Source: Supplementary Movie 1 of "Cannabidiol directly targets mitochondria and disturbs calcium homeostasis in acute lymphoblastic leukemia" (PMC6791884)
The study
The authors treat human T-lineage acute lymphoblastic leukemia cell lines with cannabidiol (CBD), a non-psychoactive cannabinoid, and look for its immediate targets in the cell, using viability, imaging and calcium measurements.

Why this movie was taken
It belongs to the monitoring of mitochondrial membrane potential in live Jurkat cells given 30 µM CBD. Cells were double-stained with MitoTracker Green, which binds mitochondrial matrix proteins, and TMRE, a cationic dye taken up by energized mitochondria. It is a confocal time series in one panel, shown in orange; this is probably the TMRE signal, but the file does not say so, and a merge of both dyes is possible. Images were taken every second; the printed clock runs from 00:00 to 02:05, read as minutes:seconds. The exact moment of CBD addition is not marked. Scale bar 10 µm.

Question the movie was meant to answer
Does the mitochondrial dye signal in Jurkat cells change during CBD exposure, and if so, how, how fast, and in which cells?

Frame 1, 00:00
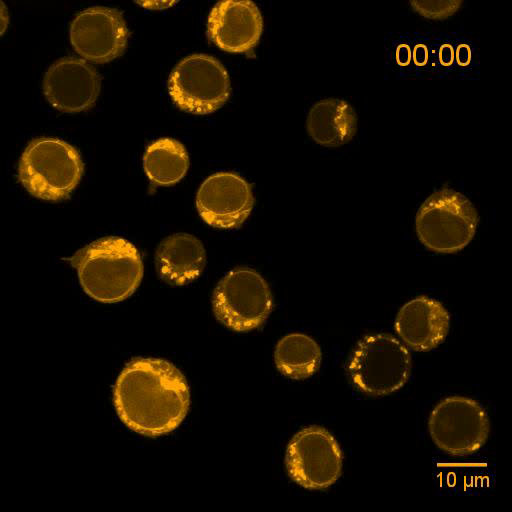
These Jurkat cells are leukemic T lymphoblasts: a large nucleus nearly fills each cell, squeezing the mitochondria into a thin rim of cytoplasm or a thicker pocket on one side. Mitochondria normally pump protons out of the matrix through the respiratory chain, and the resulting voltage, negative inside, drives ATP synthesis and calcium uptake. If this signal is TMRE, the same voltage concentrates the dye in the matrix, so depolarization should let it leak into the cytosol and then out of the cell. The experiment asks whether CBD disturbs that voltage within seconds to minutes.

Most cells still hold dye in mitochondria, seen as bright clumps and granules beside the nucleus, so at least part of the population is probably energized. The cells already differ, however. One has sharp mitochondria around a nearly dark nucleus, as expected of strong dye retention, whereas many also show a diffuse nuclear glow and a stained nuclear envelope, and a few are dim with only scattered spots. This extramitochondrial signal could mean partial depolarization, heavy dye loading or a contribution from MitoTracker Green. Several cells have rounded rather than threadlike mitochondria, possibly from fragmentation or swelling. Because CBD addition is unmarked, this may not be an untreated baseline.

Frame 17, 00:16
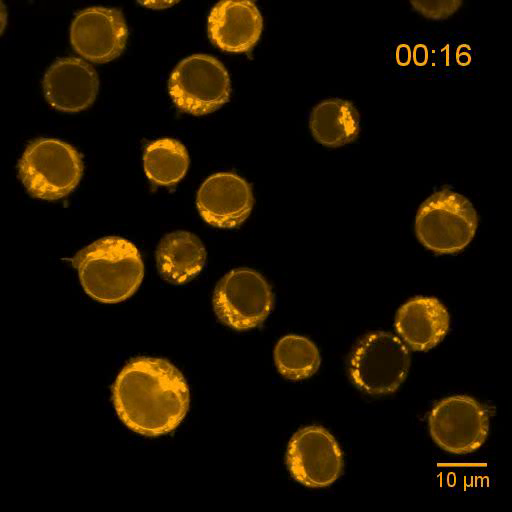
The Jurkat population gains dye signal over these 16 seconds; nothing is being lost. Seventeen of 18 cells followed become brighter, by a median of about 14%, and the nuclear glow rises in all of them, by a median of about 20%. Mitochondria stay in the same perinuclear pockets. If this is TMRE, dye may still be entering the cells, or mitochondria may be starting to release it: in neurons, an uncoupler moves a related dye, TMRM, out of mitochondria and raises total cell fluorescence as quenching is relieved (PMC3587568). The mitochondria themselves do not dim as a group, so depolarization is not shown. Bleaching would act in the opposite direction, whereas a slow focal change could contribute.

The small isolated cell gains most, by about half, as its mitochondrial cluster becomes brighter and broader. In another small cell, below the centre of the group, the brightest mitochondria fade to finer granules while its nucleus brightens. Release of dye would fit this, but so would mitochondria moving out of the thin optical section.

Fine surface projections change shape, most clearly on the lower-right cell, probably through actin remodelling in membranes that remain active.

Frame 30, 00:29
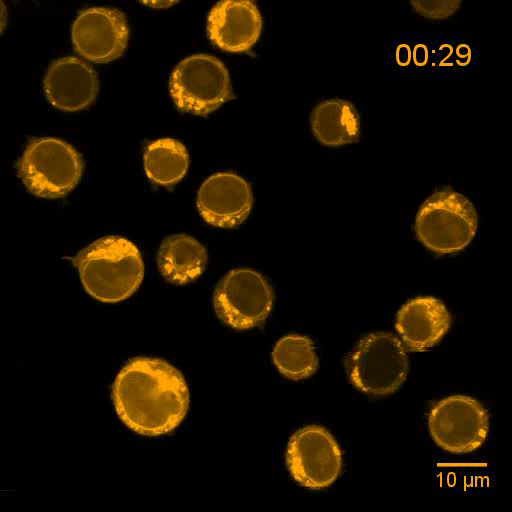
The shared rise in dye signal is levelling off: the Jurkat cells gain only about 3% more between 00:16 and 00:29, so any dye entry or redistribution is approaching a plateau. There is still no shared mitochondrial collapse, but the cell with the dark nucleus is losing its sharp staining. Its peripheral mitochondria thin and dim gradually, then look weaker still at 00:29, while its nucleus becomes slightly less dark. If this is TMRE, dye leaving depolarizing mitochondria for the cytosol and nucleus would fit, although nuclei have been brightening in cells whose mitochondria do not dim. A focal shift is a serious alternative, because this cell and its neighbours are streaked by a brief jolt during the 00:29 scan. That jolt could even be a drug addition, though nothing confirms it.

Elsewhere, mitochondria mostly keep their dye. The isolated cell retains its bright cluster, and the lower-right cell gains bright mitochondria at its edge, probably as they move into the optical section. Membranes remain active: a cell in the upper group extends a pointed projection, while the lower-right cell's fine processes recede from view.

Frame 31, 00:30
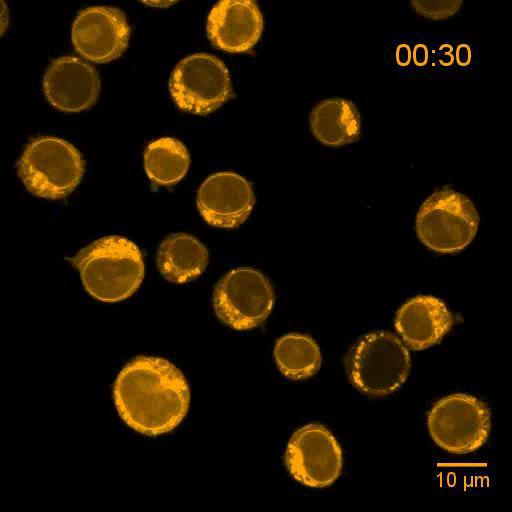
The Jurkat cells brighten together in a single second: 17 of 18 gain signal, by a median of about 8%, in both whole cells and nuclei. The dark-nucleus cell has not lost its mitochondrial charge, because its rim of mitochondria is again bright and beaded. Mitochondria could in principle repolarize this fast, but other cells change in ways that voltage cannot explain. The large cell's deeply notched nucleus now shows a shallower cleft, the small cell below the centre of the group reveals a mitochondrial pocket beneath its nucleus, and a dim cell in the upper left loses its few bright spots. Together these point to a different optical section through the cells, so the dimming I read earlier as possible dye leakage was most likely focal drift.

In the same second, a small, weakly stained protrusion appears on the small cell touching the dark-nucleus cell. It could be a bleb or projection brought into the new section, or a response to the disturbance.

The jolt and refocusing would fit liquid being added, possibly CBD, but that remains a guess. Most cells still hold dye in perinuclear mitochondria, so if this is TMRE, there is no collapse yet.

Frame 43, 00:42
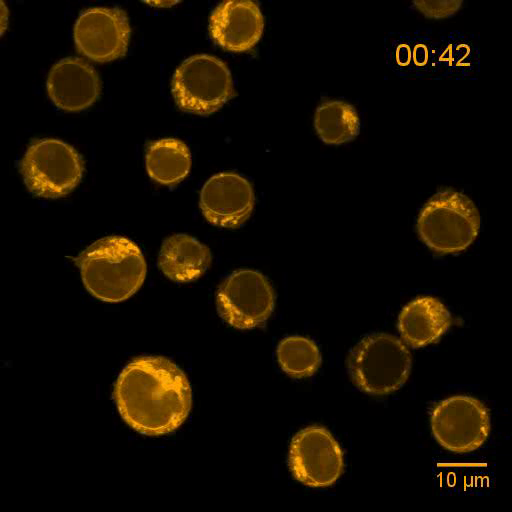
The Jurkat cells begin to lose dye together. In all 18 cells followed, the rise of the first half minute turns into a fall within about five seconds of the jolt, and by 00:42 the median cell has lost about a quarter of its 00:30 signal. A shared onset this sharp suggests a common trigger. If this is TMRE, depolarization would fit, as would dilution of outside dye or another effect of added liquid. Steady bleaching alone would not, because the same repeated scanning accompanied the earlier rise.

Nuclear signal also falls by about a quarter, so dye released from mitochondria does not build up inside the cell. Either it leaves across the plasma membrane about as fast as mitochondria release it, or plasma-membrane voltage falls too.

Focus also shifts: the large cell's nuclear notch deepens again, the small cell below the centre of the group loses the mitochondrial pocket beneath its nucleus, and the small cell beside the pointed one loses its clear nuclear outline. Drift can therefore exaggerate or mask the loss in single cells, but it does not readily explain a simultaneous decline in all of them. Bright mitochondria still stand out beside the pointed cell's indented nucleus, so it retains dye.

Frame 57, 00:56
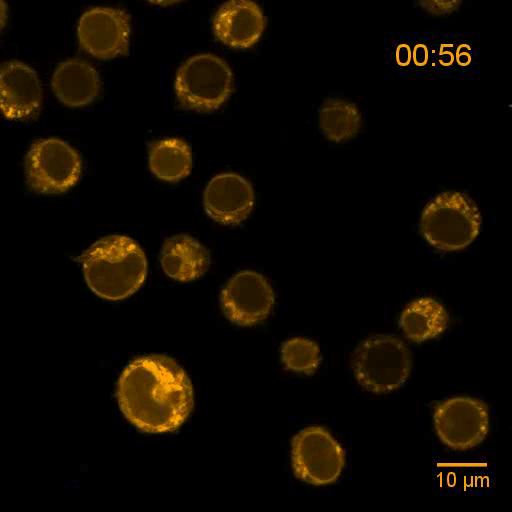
The Jurkat cells keep losing dye at a steady fractional rate, near 3% per second, so by 00:56 the median cell holds about half of its 00:30 signal. Nuclear glow falls alongside the mitochondria, giving no sign of TMRE, if this is TMRE, building up outside the matrix before it leaves.

The large notched cell seems to resist, but its brightest mitochondria began at the display ceiling, which hides early loss; its nucleus dims like the others. The ceiling also affects the pointed cell, whose dense mitochondrial band now resolves into strands and beads. Fragmentation or swelling is possible, but individual mitochondria may simply have become distinguishable as the glare fell.

Focal drift still distorts some cells. The isolated cell loses its bright pocket fastest as its nuclear outline blurs, and the small cell touching the dark-nucleus cell shows a smaller nuclear profile ringed by more mitochondria, as expected nearer the nuclear pole.

A cell enters at the left edge around 00:47–00:49, and bright mitochondria then appear beside its nucleus. It probably floated in and settled, so it retains dye but was also scanned less.

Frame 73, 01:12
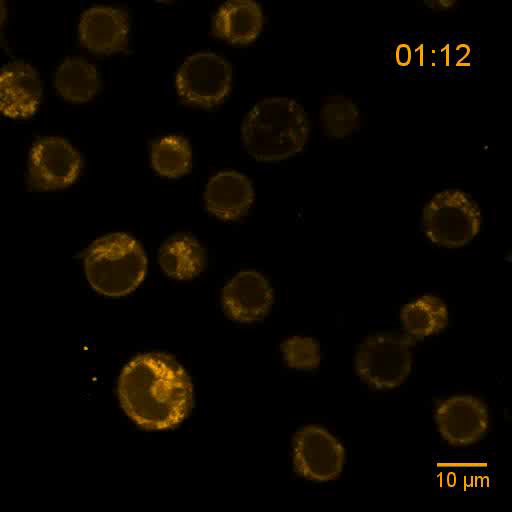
The Jurkat cells continue the dye loss that began at 00:30: by 01:12 the median cell keeps a little over a quarter of its 00:30 signal, and the strongly stained notched cell now dims visibly too. Its nuclear cleft and the pointed cell's nuclear outline stay nearly unchanged, so both remain close to the same section as they fade. Focal drift therefore cannot account for the loss.

Nuclear and cytoplasmic signals fall along with the mitochondria. If this is TMRE, the dye may be leaving whole cells as mitochondria, and perhaps the plasma membrane, depolarize. Dilution of external dye would look similar, and bleaching may add to the loss without explaining its delayed start. The recently arrived left-edge cell stays bright, which fits its lighter light exposure, though more mitochondria also enter its section.

A large cell settles beside the isolated one around 01:00, already dim, with sparse granular mitochondria. Repeated scanning here cannot explain its weak signal; prior depolarization or poor loading could. Many older cells keep visible mitochondrial clusters, so the fall is graded and no all-or-none collapse occurs.

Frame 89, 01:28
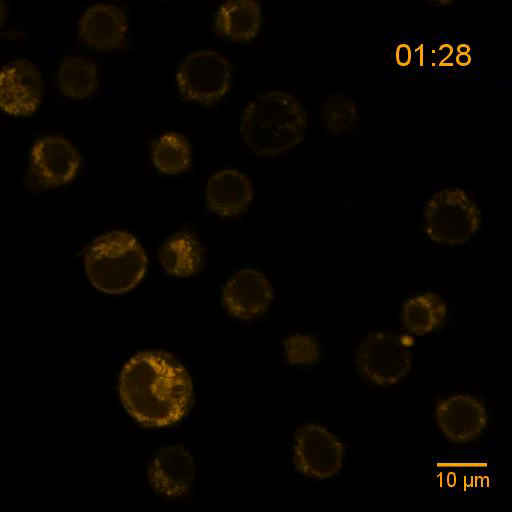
The Jurkat cells keep losing dye gradually, without a collapse, even though the notched cell's cleft and the pointed cell's indented nucleus stay nearly unchanged. Mitochondria and nuclear background fade together, so the notched cell still shows clear mitochondrial contrast. If this is TMRE, purely mitochondrial depolarization should reduce that contrast. Falling plasma-membrane voltage, which lowers dye throughout the cell, would fit better, but so would bleaching or dilution of external dye.

The left-edge cell now dims too, so its late arrival delayed the loss rather than protecting it. By contrast, a cell settling below the notched one around 01:15 is already dim, with sparse granular mitochondria. Repeated scanning here is an unlikely cause, so poor loading or earlier dye loss is more plausible, although it is still settling into focus.

Between about 01:17 and 01:23, a bright round body appears where the dark-nucleus cell meets its small neighbour, then persists. It could be a dye-rich bleb or vesicle, or a cell fragment that drifted in; its origin is unclear.

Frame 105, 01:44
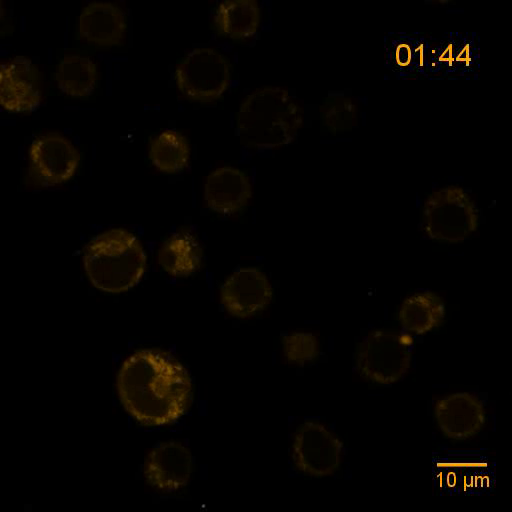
The Jurkat cells go on losing dye at about the same fractional rate, and the median cell now keeps roughly a tenth of its 00:30 signal. The notched cell shows this best: its nuclear cleft and mitochondrial pattern are preserved, yet both its mitochondria and its nuclear background dim. Its mitochondria remain clearly brighter than the nucleus, so if this is TMRE, they probably still hold some charge.

Retention is uneven. The oval lower cell, strongly stained at 00:30, keeps only about 6% and is a faint outline, while the notched cell and the small cell with a bright central cluster each keep over 20%. Starting brightness alone does not explain this, so sensitivity to the trigger may differ, although mitochondria moving into the section favour the centrally clustered cell. The small cell up and to the right of the notched one shows no distinct mitochondria, but its section now probably misses the nucleus.

The round body beside the dark-nucleus cell barely dims while the cells lose over a third of their signal. Fading is thus not uniform across objects scanned alike, which weighs against bleaching alone. The cells show no obvious rounding up, blebbing or nuclear shrinkage, so any loss of voltage here comes before visible death.

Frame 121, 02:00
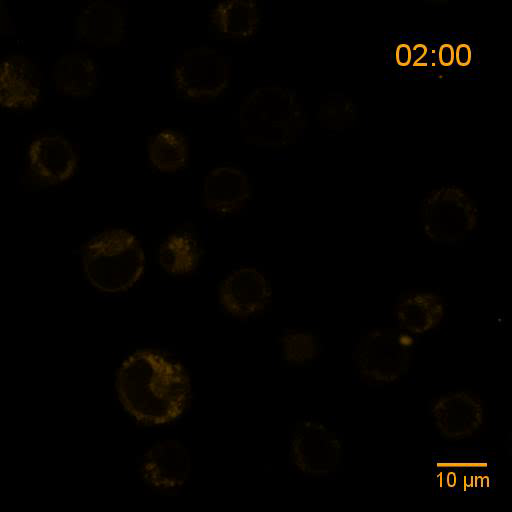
The Jurkat cells keep losing dye at a similar fractional rate, and by 02:00 only a minority still show well-defined mitochondria. The notched cell keeps its mitochondrial pattern and nuclear cleft while dimming, and the pointed cell's band fades beside an unchanged nuclear outline, so the loss is not explained by a new focal shift. If this is TMRE, these mitochondria probably retain some charge, although a contribution from MitoTracker Green could also leave a visible residue.

The dark-nucleus cell, the oval lower cell and the large latecomer beside the isolated cell are now little more than traces, for different reasons. The first began weak and the latecomer arrived weak, so they had little signal to lose. The oval cell began bright and lost a larger share than most, so it may be more sensitive.

The round body beside the dark-nucleus cell loses only about a fifth of its signal while the cells lose over 40%, again an uneven pattern that bleaching alone does not predict. A small, strongly stained particle drifts past the right edge around 01:52, far brighter than any cell, so detection has not failed. Without an untreated control, gradual depolarization is plausible but not proved.

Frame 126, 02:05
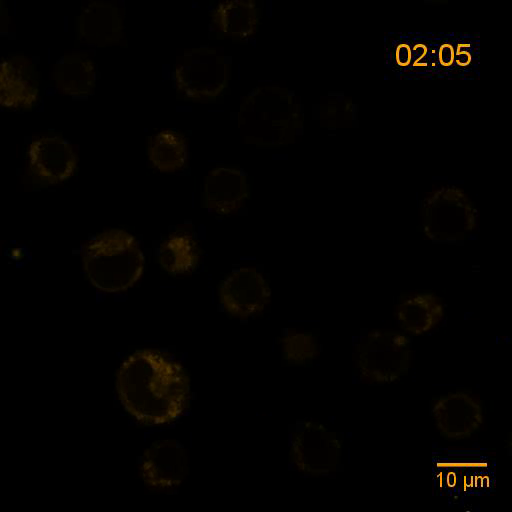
The Jurkat cells lose roughly another tenth of their signal in these last five seconds, continuing the same decline without a final collapse. The notched cell keeps its mitochondrial contrast and nuclear cleft.

The round body beside the dark-nucleus cell is the exception. It nearly disappears by 02:02 while adjacent mitochondria hold steady, then returns faintly, shifted toward that cell. Bleaching would not be expected to act so fast or reverse, so the body most likely moves through the optical section. It is probably a loosely attached bleb or fragment, though brief dye release cannot be excluded. A stained particle drifting in near the pointed cell is probably debris.

Overall, the cells gain dye signal for half a minute, then lose it together from 00:30, halving about every 20–30 seconds until a median of about 5% remains on the displayed scale. If this is TMRE, loss of mitochondrial voltage, perhaps with plasma-membrane depolarization, fits. The delayed, shared onset and the differences between objects make bleaching alone unlikely. Without a vehicle control, a separate MitoTracker Green signal or a marked addition time, dilution, addition or light effects remain possible, and the loss cannot be assigned to CBD.

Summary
Jurkat mitochondria use respiration to maintain a voltage, negative inside, that powers ATP synthesis and calcium uptake. If this signal is TMRE, that voltage and the plasma-membrane voltage together concentrate the dye in the matrix. From 00:00 to 00:29 nearly all cells gained signal, including in their nuclei, before levelling off. A jolt at 00:29 and a changed optical section with slightly brighter cells at 00:30 could reflect liquid addition, but this is a guess. Every cell followed then began to lose dye within about five seconds. The median cell kept about half of its 00:30 signal at 00:56, a little over a quarter at 01:12, a tenth at 01:44 and 5% at 02:05. Focal drift altered single cells, but the notched and pointed cells faded with their later anatomy in view. Nuclear and cytoplasmic signal fell too, with no phase of dye spilling into the nucleus after 00:30. Apart from a small protrusion on one cell at 00:30, no obvious blebbing or nuclear shrinkage accompanied the fading.

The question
The movie answers this partly. The dye signal changes in two phases: a shared rise of roughly 20% over half a minute, then a shared loss from 00:30, halving about every 20–30 seconds in most cells. The loss occurs in all 18 cells followed, slower in the notched cell, whose brightest mitochondria started at the display ceiling, and in the small centrally clustered cell, where focus contributes. Bleaching alone should begin with the first scan, so the reversal beside the jolt favours a trigger at about 00:29–00:30. In other work, CBD rapidly lowered TMRE fluorescence in Jurkat cells, and cyclosporin A, which blocks the permeability transition pore, limited the loss (PMC8395529). Whether CBD depolarizes mitochondria here remains unproved: addition is unmarked, the dyes are not separated, and no vehicle control is shown.

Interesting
1. Signal rises before it falls, in nuclei as well as whole cells. Dye may still have been loading, or early depolarization may have released and unquenched it, as an uncoupler does with TMRM in neurons (PMC3587568). The pattern is fairly certain; its cause is not, and focus may contribute. Separate channels, a marked addition, a longer baseline and FCCP would test it.

2. Nuclear and mitochondrial signals fall together, while the notched cell keeps mitochondrial contrast. The plasma membrane may depolarize too, but dilution or residual MitoTracker Green would also fit. Laser light acting on TMRM can itself generate oxidants that open the permeability transition pore (PMC9146742), so delayed light damage is possible, though it explains the synchrony beside the jolt less well. A plasma-membrane voltage dye, a vehicle control and reduced illumination would test it.

3. Objects scanned alike fade unequally: the round body beside the dark-nucleus cell holds most of its signal from 01:28 to 02:00 while cells lose most of theirs, and cells arriving at about 01:00 and 01:13 are already dim. This weighs against bleaching alone, with low to moderate confidence because focus and loading may differ. Comparing unscanned fields before and after CBD or vehicle would test it.

